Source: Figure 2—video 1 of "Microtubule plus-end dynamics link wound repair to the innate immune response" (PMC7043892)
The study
The authors wound the epidermis of living young adult worms, immobilised with levamisole, using a short 405 nm laser pulse (1–3 s). They film the subcellular response and ask how the cytoskeleton, wound repair and the innate immune response are related. The main epidermis, hyp7, is one large multinucleate cell under a cuticle; wounds are made in its lateral part, beside the seam cells.

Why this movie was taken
It is part of the basic description of the wound response, in worms without RNAi treatment. A single-copy transgene (col-62p::Lifeact::mKate2) labels filamentous actin in the adult epidermis; it is shown in greyscale, brighter where there is more signal. Single panel. Worms were wounded one to three times each; the caption says an asterisk marks the wound site, but none is visible in the first and last frames. The clock (min:s) runs from 00:00 to 08:18, about 3.3 s per frame. It is not stated whether 00:00 is before or just after the pulse. Scale bar 5 µm.

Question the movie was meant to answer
Does the distribution of actin in the lateral epidermis change after a laser wound, and if so where, when and in what form?

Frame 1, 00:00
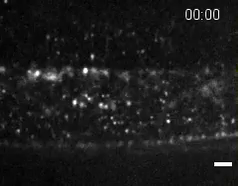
The adult hyp7 epidermis is a syncytium, one cytoplasm shared by many nuclei and bounded outside by an apical membrane that secretes and anchors the cuticle. Because no neighbouring cells can crawl in to cover a puncture, the syncytium has to reseal its membrane and rebuild its cortex from within. In earlier work on this epidermis, wounding raised cytosolic calcium and actin gathered around the wound, helping it close. The laser tests whether, how quickly and in what form such a redistribution occurs here, with Lifeact::mKate2 reporting filamentous actin.

At this moment the actin shows no wound-centred organisation. Lifeact marks scattered puncta and small clusters across a lateral strip roughly 20 µm wide, with patchy, stronger signal along one border and a thin beaded line along the other. These borders are probably where the thicker lateral epidermis meets the thin epidermis over the muscles, although a seam–hyp7 junction could contribute. The puncta may be small cortical or vesicle-associated actin patches; the brightest could instead be mKate2 accumulated in lysosomes, which one frame cannot exclude. A few clustered puncta lie in a loose arc, but no continuous ring or cleared hole is visible, so the epidermis is either still intact or too recently hit for actin to have reorganised.

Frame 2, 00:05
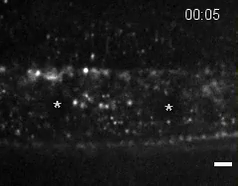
The epidermis has now been hit at two places about 30 µm apart in the same lateral strip, marked by the asterisks, and the first visible effect is local loss of Lifeact rather than recruitment. Around each mark, puncta present at 00:00 have faded or vanished, leaving dim zones several micrometres across. Puncta between the wounds, only about 5 µm from one site, largely keep their positions, as do the borders, so the tissue has not been dragged toward either wound. This suggests 00:00 preceded the damage, at least at these sites.

The pulse probably disrupted membrane and cortical actin locally, but it could also have bleached mKate2, so a dim zone does not measure the size of the hole. Calcium may already be entering through the breaches, though nothing here reports it. No ring or actin-rich rim is visible yet, so any repair assembly must come later; signal returning in a wound-centred pattern would indicate more than recovery from bleaching.

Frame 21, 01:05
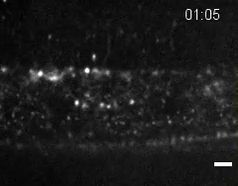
The epidermis begins to reorganise its fine actin beside the first wound during this minute, but has not yet built a ring. Small Lifeact puncta and short curved wisps become modestly more distinct and numerous beside and below that wound, on the side away from the bright cluster, building gradually from about half a minute. The surroundings of the second wound show no clear gain yet, so the two sites are not responding in step at this scale. The new structures are probably cortical or vesicle-associated actin assemblies, perhaps calcium-triggered, though slight refocusing could reveal some of them.

Both wound centres stay dim. Lifeact generally exchanges on filaments within seconds, so bleaching alone should have refilled by now; the persistent gap favours real loss of cortical actin, although bleached stable bodies would also stay dark. The brightest puncta between the wounds hold their relative positions and brightness while fainter ones change, consistent with stable, possibly lysosomal, mKate2 deposits rather than actin travelling to the wounds. Nothing shows contraction toward either site.

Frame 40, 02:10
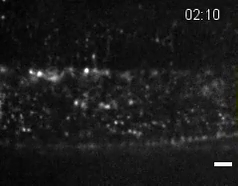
The epidermis continues to redistribute its actin into discrete patches rather than assembling a ring. In the lower half of the lateral strip, the fine haze and wisps give way to sharper puncta, some in short rows. This happens first on the side of the first wound away from the bright bodies, mostly by about 01:25, and then below the stretch between the wounds, from about 01:40. A tight pair of puncta appears by about 02:00 and persists. A few new specks also dot the thin epidermis over the muscle, so the response, if it is one, is not confined to the wound edges.

The bright bodies between the wounds stay in place; some lose about a fifth of their signal while a neighbour brightens slightly, so uniform bleaching does not account for it and their own actin content or depth may be changing. The new puncta suggest local actin assembly, perhaps on endocytic or other vesicles, although a small focal shift could contribute. The first wound's centre remains actin-poor, and nothing shows its edge contracting.

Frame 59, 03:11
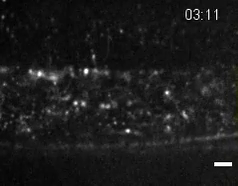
The epidermis is now building larger actin assemblies around its wounds, the first wound-centred pattern in this movie. Around the second wound, a focus faint at 02:21 brightens almost in place through 03:11. From about 02:40, two patches and an elongated cluster join it, a few micrometres from the actin-poor centre, with a thin strand linking the first focus to the cluster by the end. This growth in place suggests local nucleation, probably downstream of calcium and Rho-family GTPases, rather than transport of existing bodies. Irregular patches also thicken near the first wound, mostly after 02:50.

The pattern is still a broken set of foci, not a closed ring, and nothing shows the gaps shrinking. Further away, many small puncta in rows fade while one strengthens, perhaps as actin is redistributed. The beaded border becomes a smoother line, which may be reorganisation or a small focal shift. Focus alone poorly explains foci brightening selectively around the wound while the older bodies stay steady or dim.

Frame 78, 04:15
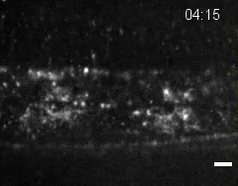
The epidermis is now spreading its scattered actin foci into meshworks around both wounds. At the second wound, haze and fine strands fill in below the actin-poor centre from about 03:24. By about 03:55 a thin curved edge borders part of that centre, leaving a dark gap roughly 3 µm across. This is the first hint of a rim, but it remains open on the side toward the first wound. There, patches thicken on both sides of a narrower gap.

The foci grow nearly in place and the older bodies between the wounds barely move, so local polymerisation fits better than cortex being pulled inward. In earlier work on this epidermis, wound closure depended on Cdc42 and Arp2/3-driven actin rather than myosin contraction; a branched network is plausible here, though Lifeact cannot identify it. The isolated spot that had strengthened away from the wounds fades out, so it was probably a transient actin patch rather than a lysosome, or it left focus. Neither gap has clearly shrunk.

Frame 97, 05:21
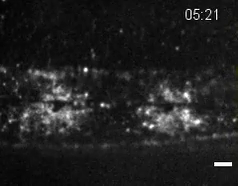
The epidermis is now consolidating its patches into dense actin meshworks around both wounds, each almost 20 µm long, with actin-poor cortex still separating them. Growth is gradual. At the second wound, new foci brighten on the outer flanks from about 05:00, while one older focus above the gap softens into surrounding mesh and its neighbour brightens. This turnover, with little inward movement, favours continued local assembly, plausibly branched actin, over a contracting cable.

At the first wound the inner edges sharpen, leaving an actin-poor gap about 3 µm across; the second gap may be slightly narrower than at 04:15, but not convincingly. Neither is enclosed by a ring, because a thin dark line along the body axis continues from each gap and splits both meshworks. That line may follow the seam boundary or overlying alae, where hyp7 actin is excluded or out of focus, so the dark area is not all open wound. Membrane resealing cannot be judged from Lifeact.

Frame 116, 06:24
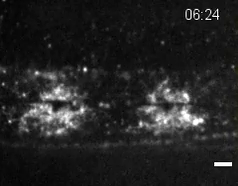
The epidermis is now packing more filamentous actin into its existing meshworks rather than extending them. At the first wound, Lifeact rises gradually on both flanks and separate foci blend into denser mesh, with little change in overall length, while the patch near the lateral border fades. Local assembly, perhaps drawing on actin released from outlying patches, would explain this contrast, although a slight focal change could contribute.

At the second wound, foci on one outer flank merge into a very bright cluster while those on the opposite flank dim, and the mesh above the gap resolves into short curved strands. So turnover continues inside each assembly. Actin also begins to encroach on this wound's gap, whose actin-poor area shrinks by about a quarter or more, mostly after 05:45. The first gap stays close to 3 µm across. The dark axial line persists, so there is still no closed ring, and the mesh does not move inward as a whole.

The brightest body still standing between the wounds loses about a third of its signal, and another beside the first wound loses more, while the bright border spot dims only about a tenth. Uniform bleaching does not explain that, which weakens the earlier suggestion that they are stable lysosomal deposits.

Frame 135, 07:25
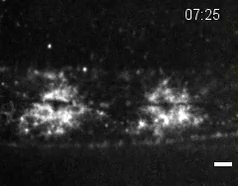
The epidermis is now remodelling its actin meshworks more than enlarging them. At the second wound, the very bright cluster on one outer flank fades steadily to a few faint patches, while a focus on the opposite flank brightens almost in place and two foci just below the gap strengthen. Having formed, peaked and faded within about two and a half minutes, that cluster was probably a transient actin assembly. Disassembly there may return monomers for growth elsewhere, but Lifeact cannot trace them.

The mesh margins also fray into fine, roughly outward-pointing strands. On the first wound's flank facing the second, faint strands with a loop-like outline appear, and from about 06:55 a new patch forms beyond them, about 12 µm from the gap, where cortex had been actin-poor. These could be growing filament bundles or actin around membrane compartments, and they show that new assembly is not confined to the wound edge.

Both actin-poor gaps shrink in area, by about a quarter to a third, as denser mesh builds along their borders. The mesh shifts inward by at most a few tenths of a micrometre, so local filling explains this better than contraction. The dark line beside the second gap also starts to fill on the side away from the first wound, but neither gap is ringed.

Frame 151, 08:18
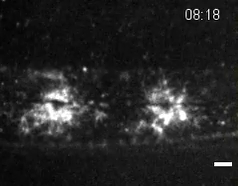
The epidermis is now concentrating its actin close to the wounds while much of the outlying mesh thins. At the second wound, the outer-flank focus toward the first wound and the mesh on the far flank fade, while the foci just below the gap condense into thick, compact masses. A short curved cluster farther below brightens late, mostly from about 08:00. The recent patch between the wounds spreads into a small star of strands instead of joining either mesh. These opposing changes suggest continued local turnover, perhaps with bundling or denser branching, more than a simple focal shift.

Actin increasingly bridges the dark axial line on the side of the second gap away from the first wound, plainly so by about 07:55. The line is therefore not an absolute barrier to Lifeact signal here, and the rim becomes more complete, though still broken toward the first wound. At both wounds the gap keeps shrinking, to roughly half its 06:24 area, as bright mesh fills in along its borders.

By eight minutes, wounding has produced two local actin meshworks, assembled over minutes mainly from foci growing in place, and they are encroaching on the actin-poor centres. No closed, contracting ring has appeared. Lifeact cannot show whether the membrane has resealed, and an actin-poor gap need not be an open hole.

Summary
The hyp7 syncytium has no neighbouring cells to cover a puncture, so it must reseal and rebuild its cortex from within. At 00:00, Lifeact marks scattered puncta and patchy borders of the lateral epidermis. By 00:05, two sites about 30 µm apart have lost local signal, through cortical damage, bleaching or both. Fine puncta and wisps sharpen from about 00:30 to 02:10, mainly beside the first wound and then between the wounds, without forming a rim. From about 02:40, foci brighten nearly in place around the second wound, then around the first. They spread into meshworks by 04:15 and become dense assemblies about 20 µm long by 05:21–06:24. Foci then appear and fade within them, and by 08:18 the brightest actin lies close to the gaps while the outskirts thin. Actin encroaches on the second gap from about 05:45 and on both after 06:24, roughly halving their area by 08:10, but neither closes and no continuous ring contracts. Growth in place fits local polymerisation, probably downstream of calcium, CDC-42 and Arp2/3, as earlier work on this epidermis suggests [PMC7855202].

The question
Yes: filamentous actin redistributes from scattered puncta to two wound-centred accumulations. The frames at 00:00 and 01:05 show no ring or dense mesh. The change becomes wound-centred by 03:11, is plain at 04:15, and is strongest from 06:24 to 08:18. Its form is a patchy meshwork reaching several micrometres from a slowly filling actin-poor gap, split along the body axis, rather than a closed ring. The movie answers where, when and in what form clearly for this worm. It answers mechanism only partly: it has no unwounded control, membrane marker or nucleator perturbation, it ends before the gaps close, and Lifeact cannot separate new assembly from filament rearrangement. In the study's companion recording of these same wounds, the microtubule-tip protein EBP-2 accumulates inside the gaps, so they hold cytoplasm and are not simply holes. In its recording of another wound, a nearly closed actin rim is present by about ten minutes and fills in by about sixteen, so the partial rim here may be an earlier stage.

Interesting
1. A dark axial line splits both meshworks and is partly bridged at the second wound from about 07:00, clearly by 07:55. It may reflect the seam boundary or alae limiting where hyp7 builds actin. The line is clear, but its identity is uncertain. Co-imaging a seam-junction marker with z-stacks, and wounding farther from the seam, would test this.

2. Puncta between the wounds and border patches fade as the meshworks grow, while one border spot persists, dimming by about a quarter. The wounds may draw on a shared actin pool. I have low to moderate confidence, because bleaching and focus contribute and one body began fading before the meshes formed. Unwounded imaging controls, a second membrane-bound fluorophore, and one versus two wounds per worm could separate these.

3. The second wound's outer-flank cluster forms, peaks and fades within about two and a half minutes, and a star-shaped patch arises about 12 µm from the first gap after 06:55, so the mesh seems to be remodelled while it accumulates. I am fairly confident of the turnover, less so of its cause. Photobleaching recovery of labelled actin, and Arp2/3 or cofilin depletion, would test assembly and disassembly.

